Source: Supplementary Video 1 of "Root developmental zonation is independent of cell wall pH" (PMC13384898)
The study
The authors build WALLΦ, a genetically encoded pH sensor meant to sit in the plant cell wall, and use it in Arabidopsis thaliana roots to study cell wall pH, auxin and root growth. The sensor joins a cellulose-binding module to two fluorescent proteins: mNeonGreen, whose brightness depends strongly on pH (dimmer when more acidic), and mCherry, which is nearly insensitive to pH.

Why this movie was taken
It is part of the basic description of the sensor in a living, growing root. No treatment is stated. The seedling lies on a slice of solid half-strength MS medium without sucrose, under a spinning disk confocal microscope. Four views of the same root, left to right: mNeonGreen (green), mCherry (magenta), merge, and segmented ratio (mNeonGreen divided by mCherry, in false colour; a higher ratio means higher pH; no colour key is printed). The printed clock runs from 00:00 to 11:00 (hh:mm) over 67 frames, about 10 min apart. Scale bar 100 µm.

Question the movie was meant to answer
Where does the sensor signal appear in each channel of a growing root, and how does the ratio vary along the root and over time?

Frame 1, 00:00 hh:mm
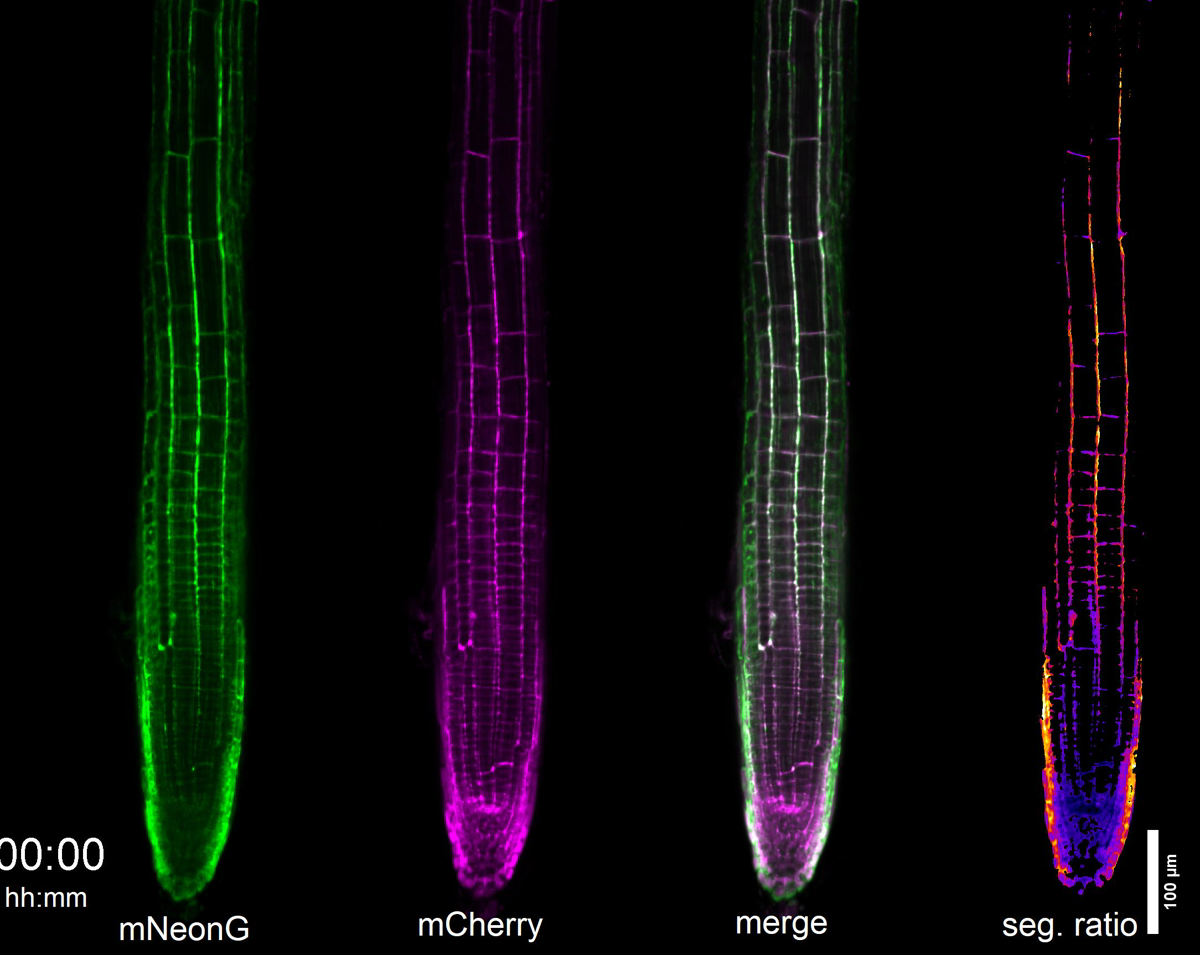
This is a growing Arabidopsis root tip. A columella and lateral root cap sheathe the meristem, where small cells divide, and their descendants pass into the elongation zone. Each cell grows by turgor stretching its wall. In the acid-growth model, plasma-membrane H⁺-ATPases pump protons into the wall and activate loosening proteins such as expansins, with auxin tuning that proton balance. WALLΦ reads wall pH by dividing pH-sensitive mNeonGreen by the near-insensitive mCherry reference, so the movie asks how this balance is patterned as cells grow.

The root appears intact and organised for growth: short, closely stacked cells near the tip give way to progressively longer cells shootward. Both fluorophores outline the cells, as expected for a wall-bound sensor, although the tip also has diffuse signal that may include sensor inside cells. The ratio is already uneven. It is highest along the outer flanks of the root cap, low inside the meristem and tip, and higher again along the longitudinal walls of elongating files, whose cross walls read lower. Taken directly, this means a less acidic cap surface and side walls. However, unequal fluorophore maturation or loss of mNeonGreen light from deeper tissue could contribute, and without a colour key no pH values can be assigned.

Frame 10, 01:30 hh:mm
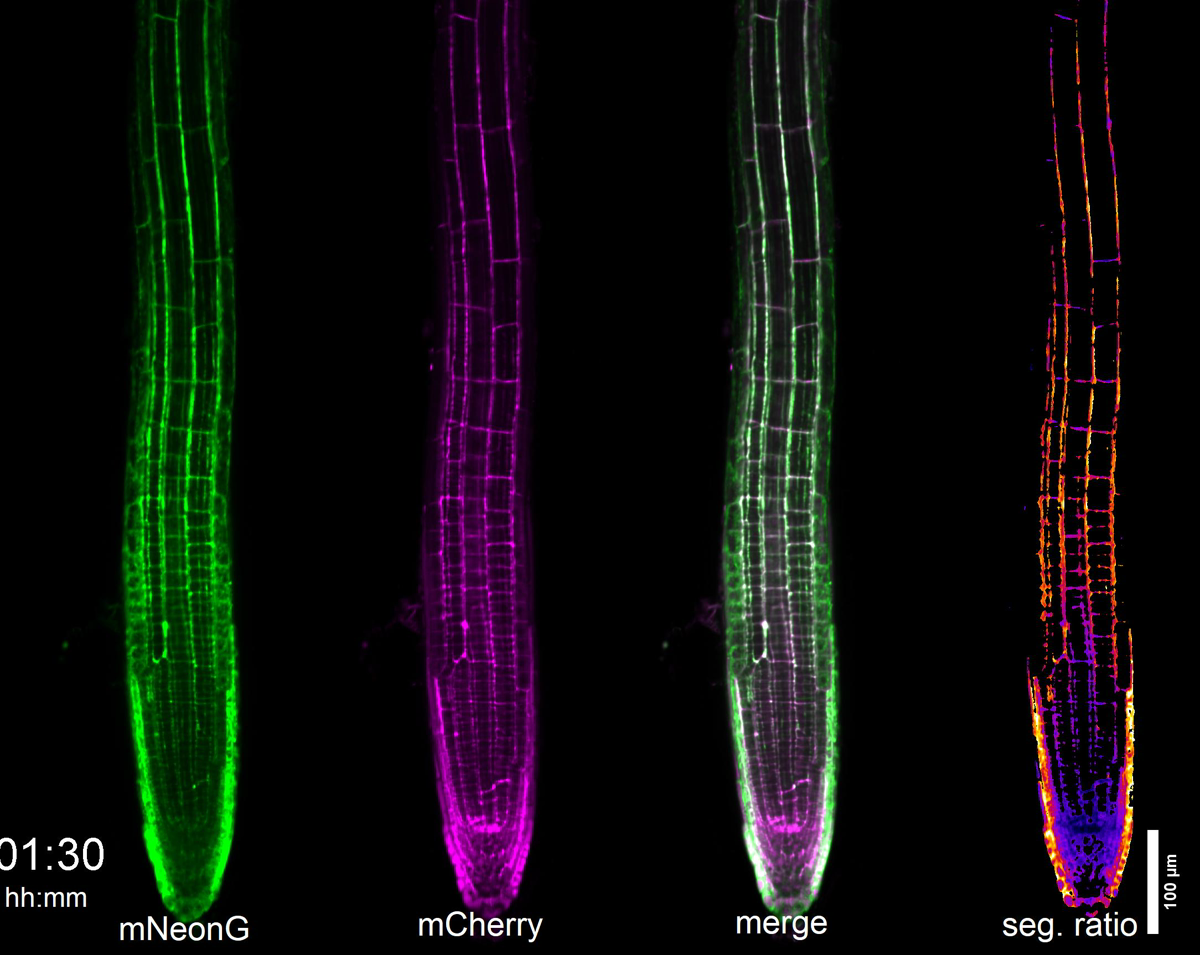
The root is growing fast, driven by cells that have left the meristem. Cells in early and middle elongation lengthen by about a third to a half, pushing their cross walls apart, while the stacked meristematic cells barely change. Tissue at the shootward end of the view moves away from the stem-cell region at roughly 100 µm per hour. That is close to the average reported for wild-type Arabidopsis roots (PMC10671601), so the root starts healthy. Those cells are still stretching, so the growth zone probably extends beyond the view. The pattern fits turgor stretching yielding walls.

The ratio rises where cells leave the meristem, in side walls and cross walls alike, so side walls keep their lead. The innermost tip stays low and the cap flanks stay high, so this is not a uniform brightening. Dyes at the root surface also show a relatively alkaline domain in the transition and early elongation zones, which depends on auxin influx (PMC10414970), so part of the rise may be real. Adjustment after mounting could also contribute, as could a changed optical plane, because outer files have come into view. Expansion alongside a higher ratio does not refute acid growth, since no pH threshold can be read.

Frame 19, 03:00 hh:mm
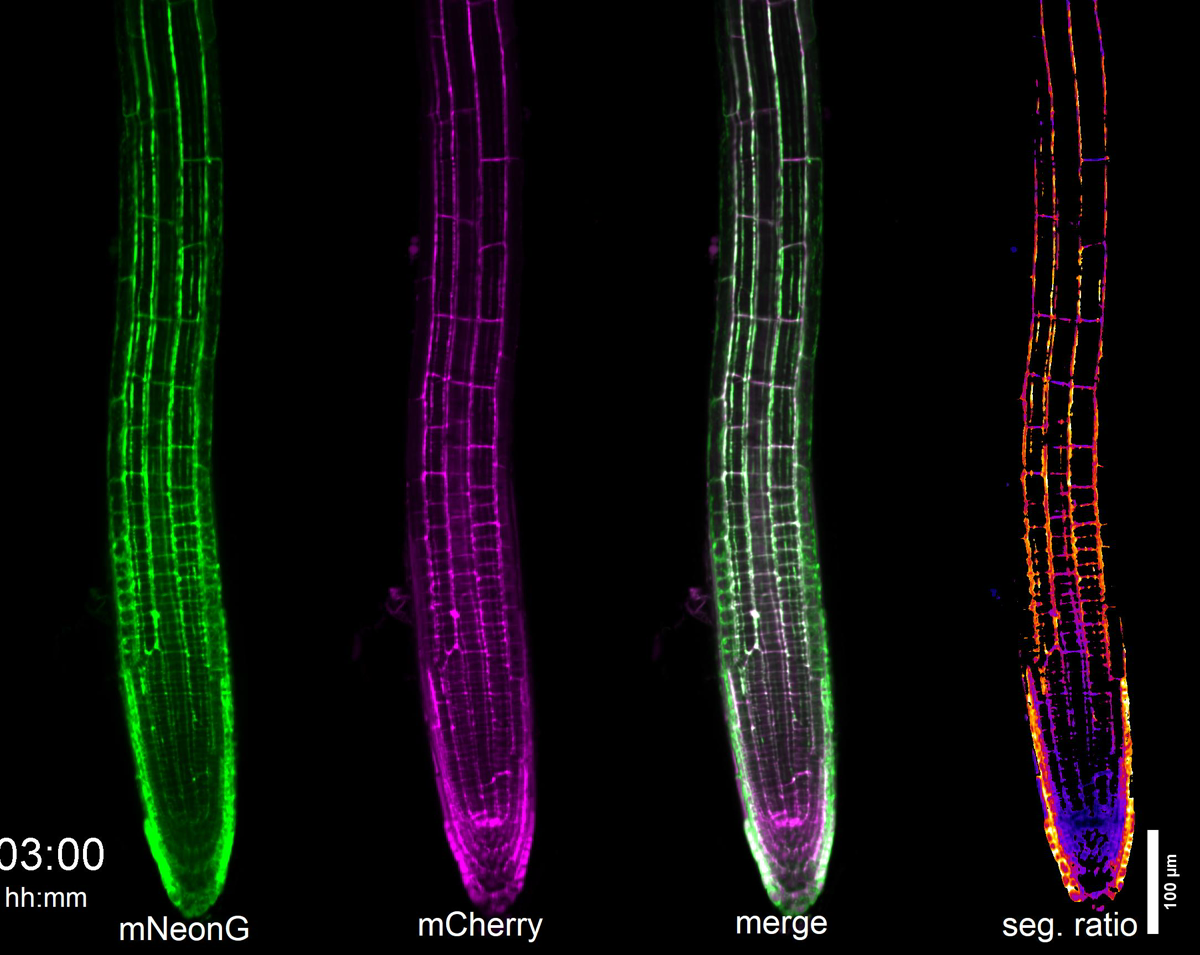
The elongation zone keeps growing but has begun to slow. Consecutive cells along one outer file still lengthen by about a third in 90 minutes, while the meristem changes little, and the oldest of these cells is carried about 100 µm shootward. At the shootward end of the view, however, tissue now moves away from the tip at about 80 µm per hour, down from about 100, because cells farthest from the tip stretch less than cells at the same distance did before. The tip stays almost fixed in view, so the frame is either following it or the medium is resisting it. A slight bow develops in the elongating region, perhaps from mild compression or uneven growth between flanks.

The same cross walls read a lower ratio as their cells pass through elongation, while many side walls remain high. Cross walls may become locally more acidic. Sensor age is another explanation: side walls stretch and gain fresh material, whereas barely stretching cross walls may keep older sensor. Simple maturation would explain little over hours, since listed times for the two fluorophores are only about 10 and 15 minutes (PMC7001971), though unequal loss of the two signals remains possible. The high cap flanks and low-ratio tip interior persist.

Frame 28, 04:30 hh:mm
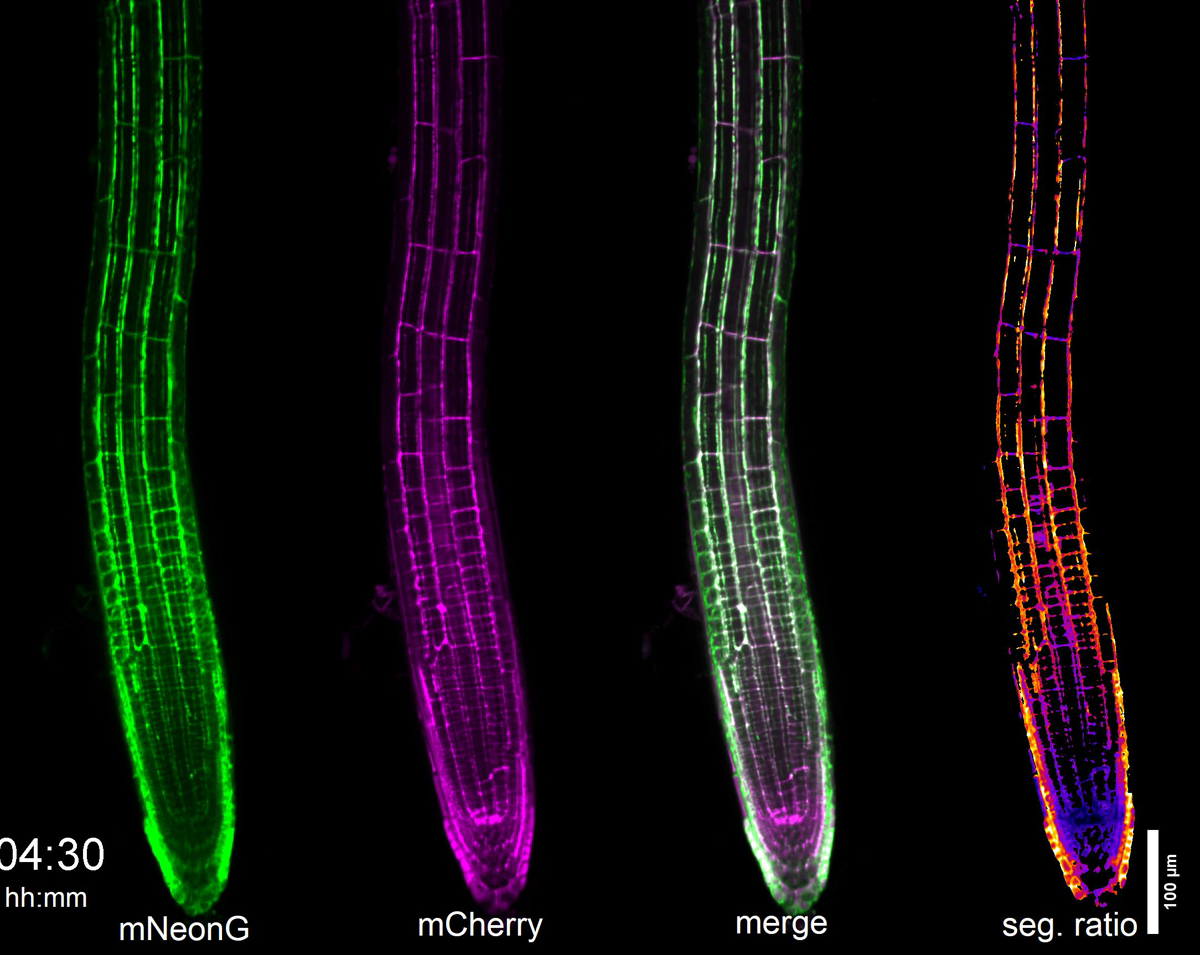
Growth continues but is easing further, and it is concentrated where cells have left the meristem. Three consecutive cells in one file lengthen by about a quarter to a third, while the next older cell gains only about 15%. Older tissue at the shootward end of the view now leaves the tip at a little under 70 µm per hour, against about 80 before, so the oldest tracked cross wall is still carried nearly 100 µm in 90 minutes. Older walls probably yield less than they did, through stiffening or reduced loosening. The elongating region also swings sideways relative to the tip, perhaps as continued growth pushes against the medium.

As they move away from the meristem, tracked cross walls again tend toward lower ratios, repeating the earlier trend. In early elongation, outer segmented side walls also read lower than many inner ones, although both stretch by similar amounts. Stretching and sensor renewal alone therefore explain this contrast poorly; local acidity, tissue-specific expression or optical depth could contribute. The faint outermost surface is largely missing from the segmentation, so these walls should not be read as the epidermal surface.

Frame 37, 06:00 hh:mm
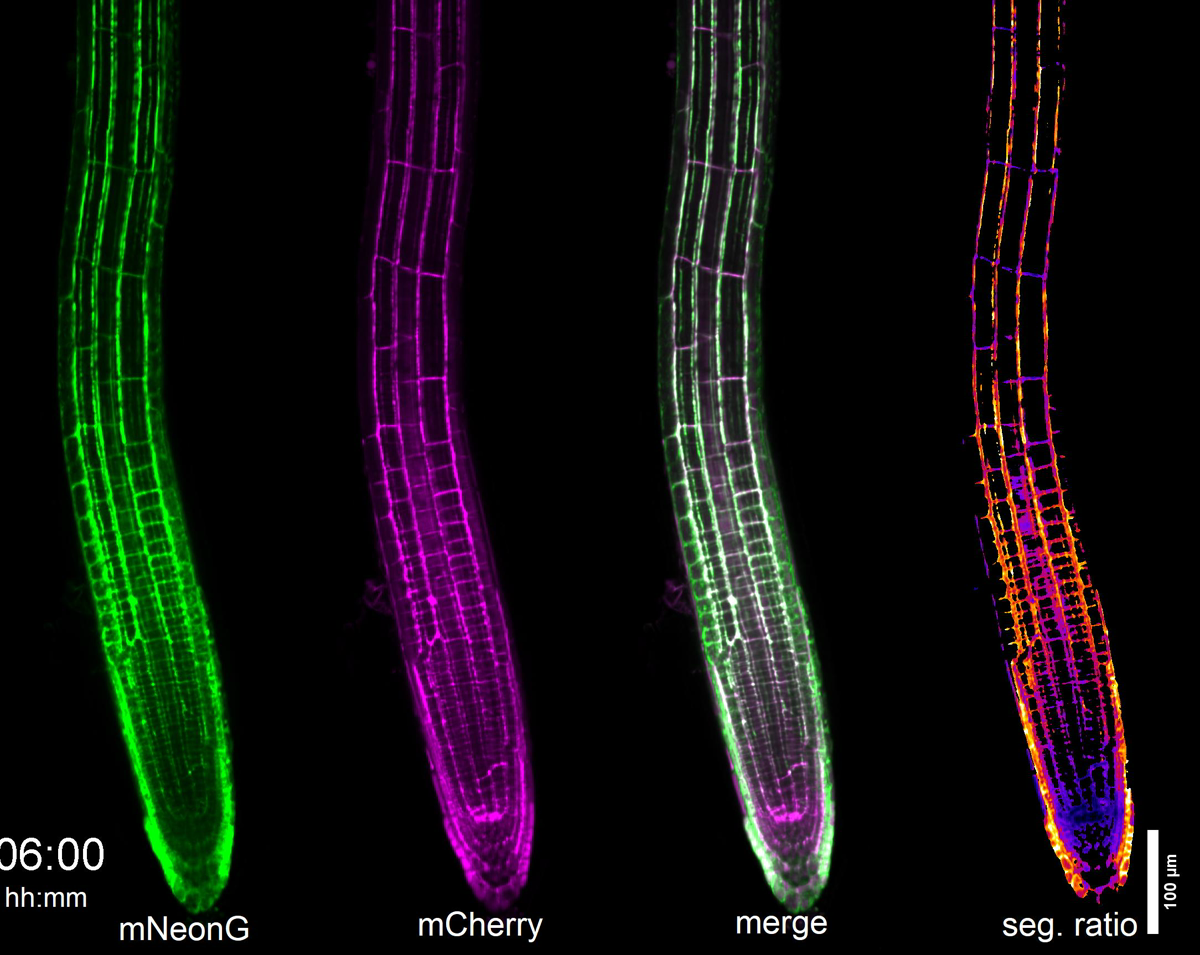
The elongation zone is shortening from its shootward side. In the two outermost clearly marked files, cells in early and middle elongation still lengthen by about 20 to 35% in 90 minutes, whereas the next older cell in each gains only about 10%. Age alone does not explain this: cells at the same distance from the tip gained more than 20% between 01:30 and 03:00. Walls in late elongation therefore now yield less to turgor, through earlier stiffening or reduced loosening. Combined growth carries older cross walls 80 to 90 µm shootward, slightly less than before, and the elongating region keeps swinging gradually sideways around the nearly fixed tip.

The ratio shows no matching step: side walls of slowing cells read at least as high as those of faster ones below them, while cross walls again drift lower as cells age. Longitudinal wall pH may therefore not be what limits growth here, although unequal fluorophore turnover and the unimaged outer epidermal wall leave this open. The high cap flanks and low innermost tip are unchanged, but walls of the shootward meristem read a little higher than before.

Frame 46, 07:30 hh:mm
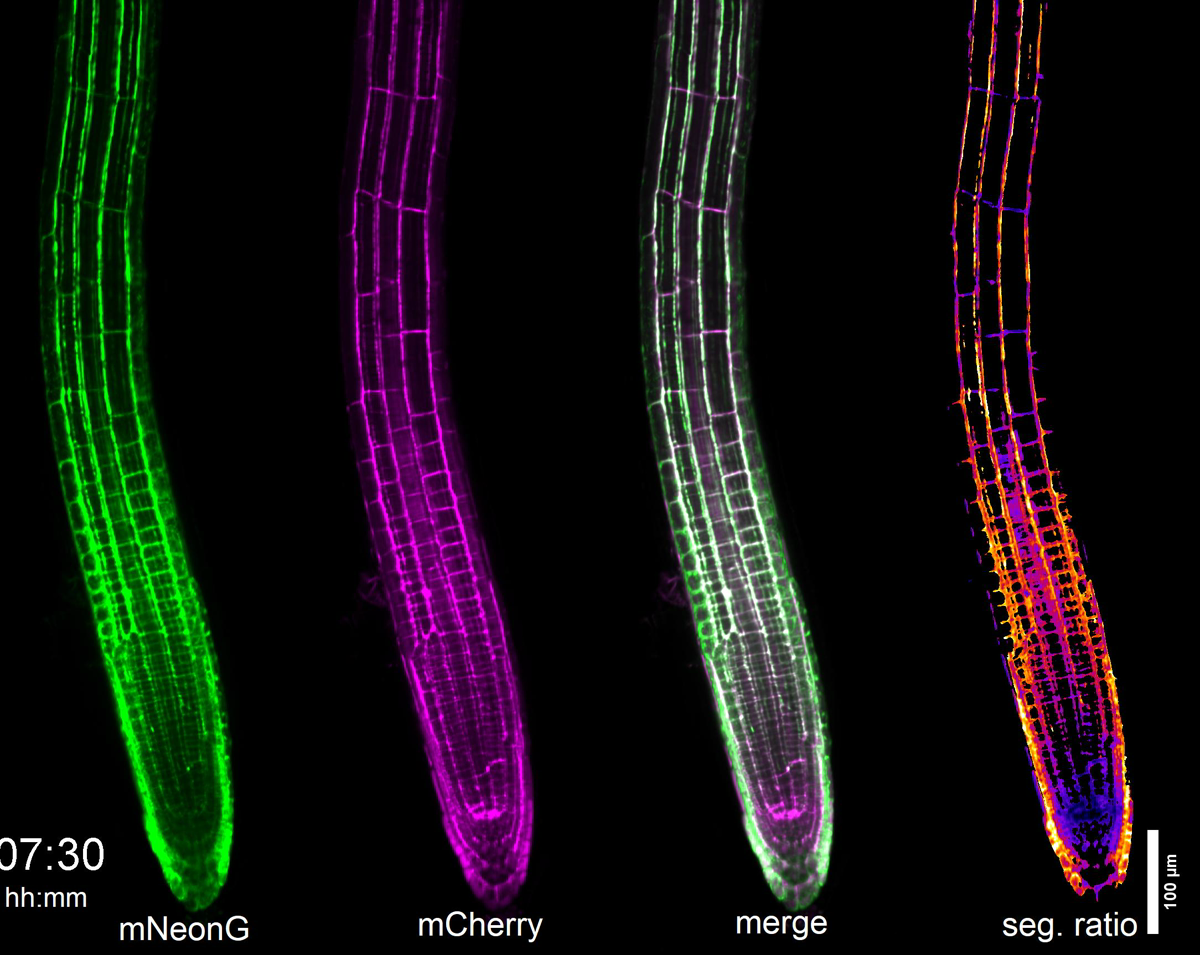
Total elongation falls further. In the two outermost clearly marked files, younger cells still lengthen by about a quarter, the next older by about 12 to 16%, and the oldest tracked by under 10%. Older cross walls move only about 70 µm shootward in 90 minutes, so tissue leaves the tip at just under 50 µm per hour, about half the starting rate. Cells just leaving the meristem have hardly slowed, so the loss again comes mainly from the shootward part of the growth zone, where walls now stop yielding nearer the tip. Mechanical resistance or imaging stress could drive this. The elongating region still swings sideways around a nearly fixed tip.

The ratio pattern is largely unchanged, although longitudinal walls in the later growth zone read slightly lower than at 06:00 and shootward meristem walls slightly higher. The zone that stops growing is therefore not becoming more alkaline by this sensor. A low-ratio patch persists along the central axis where cells begin elongating. There, mCherry signal is diffuse rather than confined to walls, so the patch may report intracellular sensor or out-of-focus tissue, not acidic wall.

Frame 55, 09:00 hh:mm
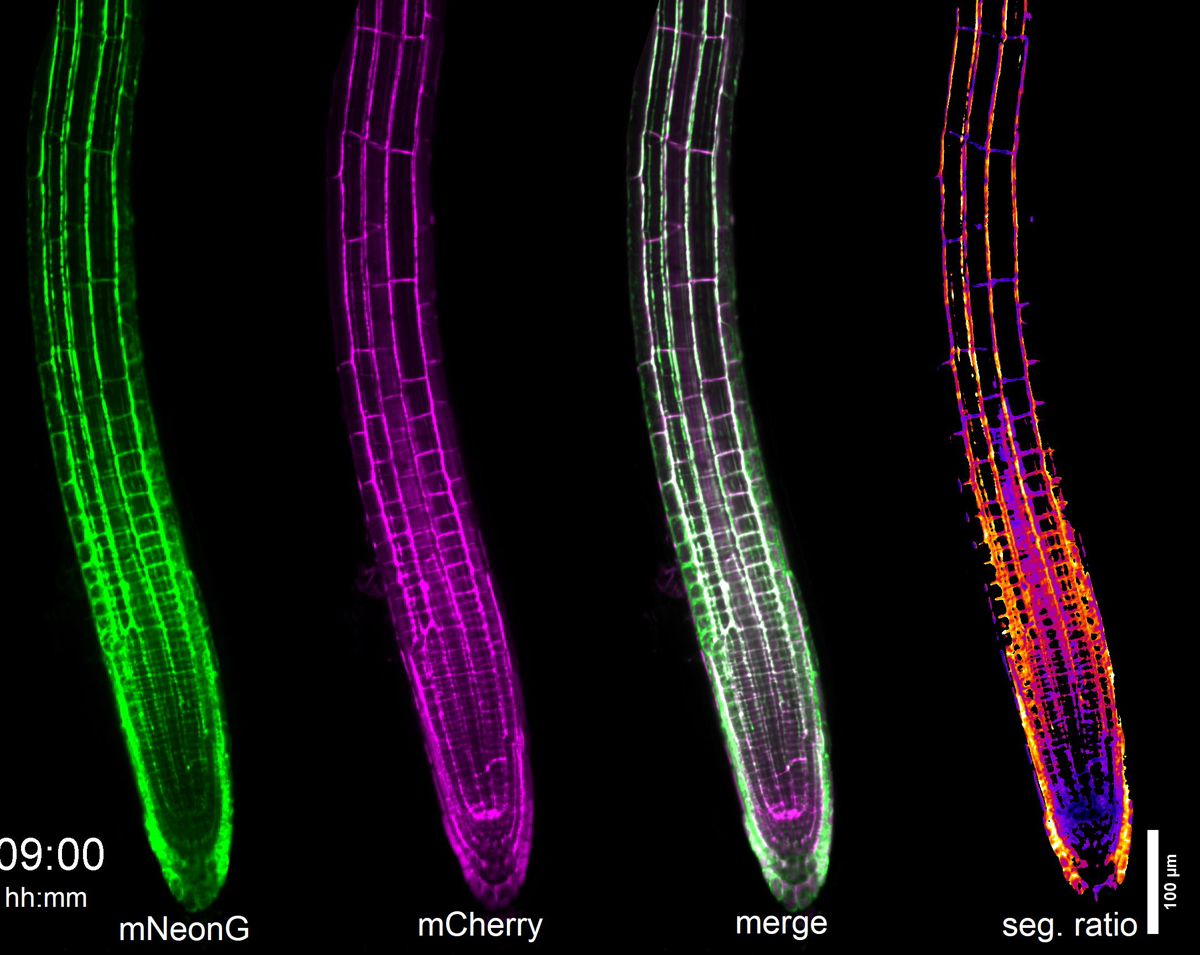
As elongation ends, the root has probably begun to make root hairs. From about 08:00 a small mCherry-rich spot, some 3 by 6 µm, grows brighter on the outer wall of one epidermal cell, close to its rootward end, roughly 550 µm from the stem-cell region. That is where Arabidopsis trichoblasts start a hair bulge. Its mNeonGreen barely rises, so the ratio there is low. In other work the wall acidifies locally at hair initiation, from about pH 5 to 4.5 (PMC9363702). That fits, but sensor accumulation could also contribute.

Total elongation keeps falling: older cross walls move only 55 to 60 µm shootward, against about 70 µm before, steadily and without a sudden stop. In the clearest outer file, the oldest tracked cell barely lengthens, the next gains about 8%, and the one below about 20%. Early elongation has changed little since the last interval, so the shootward edge of the growth zone has drawn in again. Side walls here read similar to or slightly lower than before, and cross walls stay low, so growth arrest has no alkaline counterpart. The low-ratio axial patch reaches slightly farther shootward as its diffuse mCherry brightens, so this is not evidence of wall acidification.

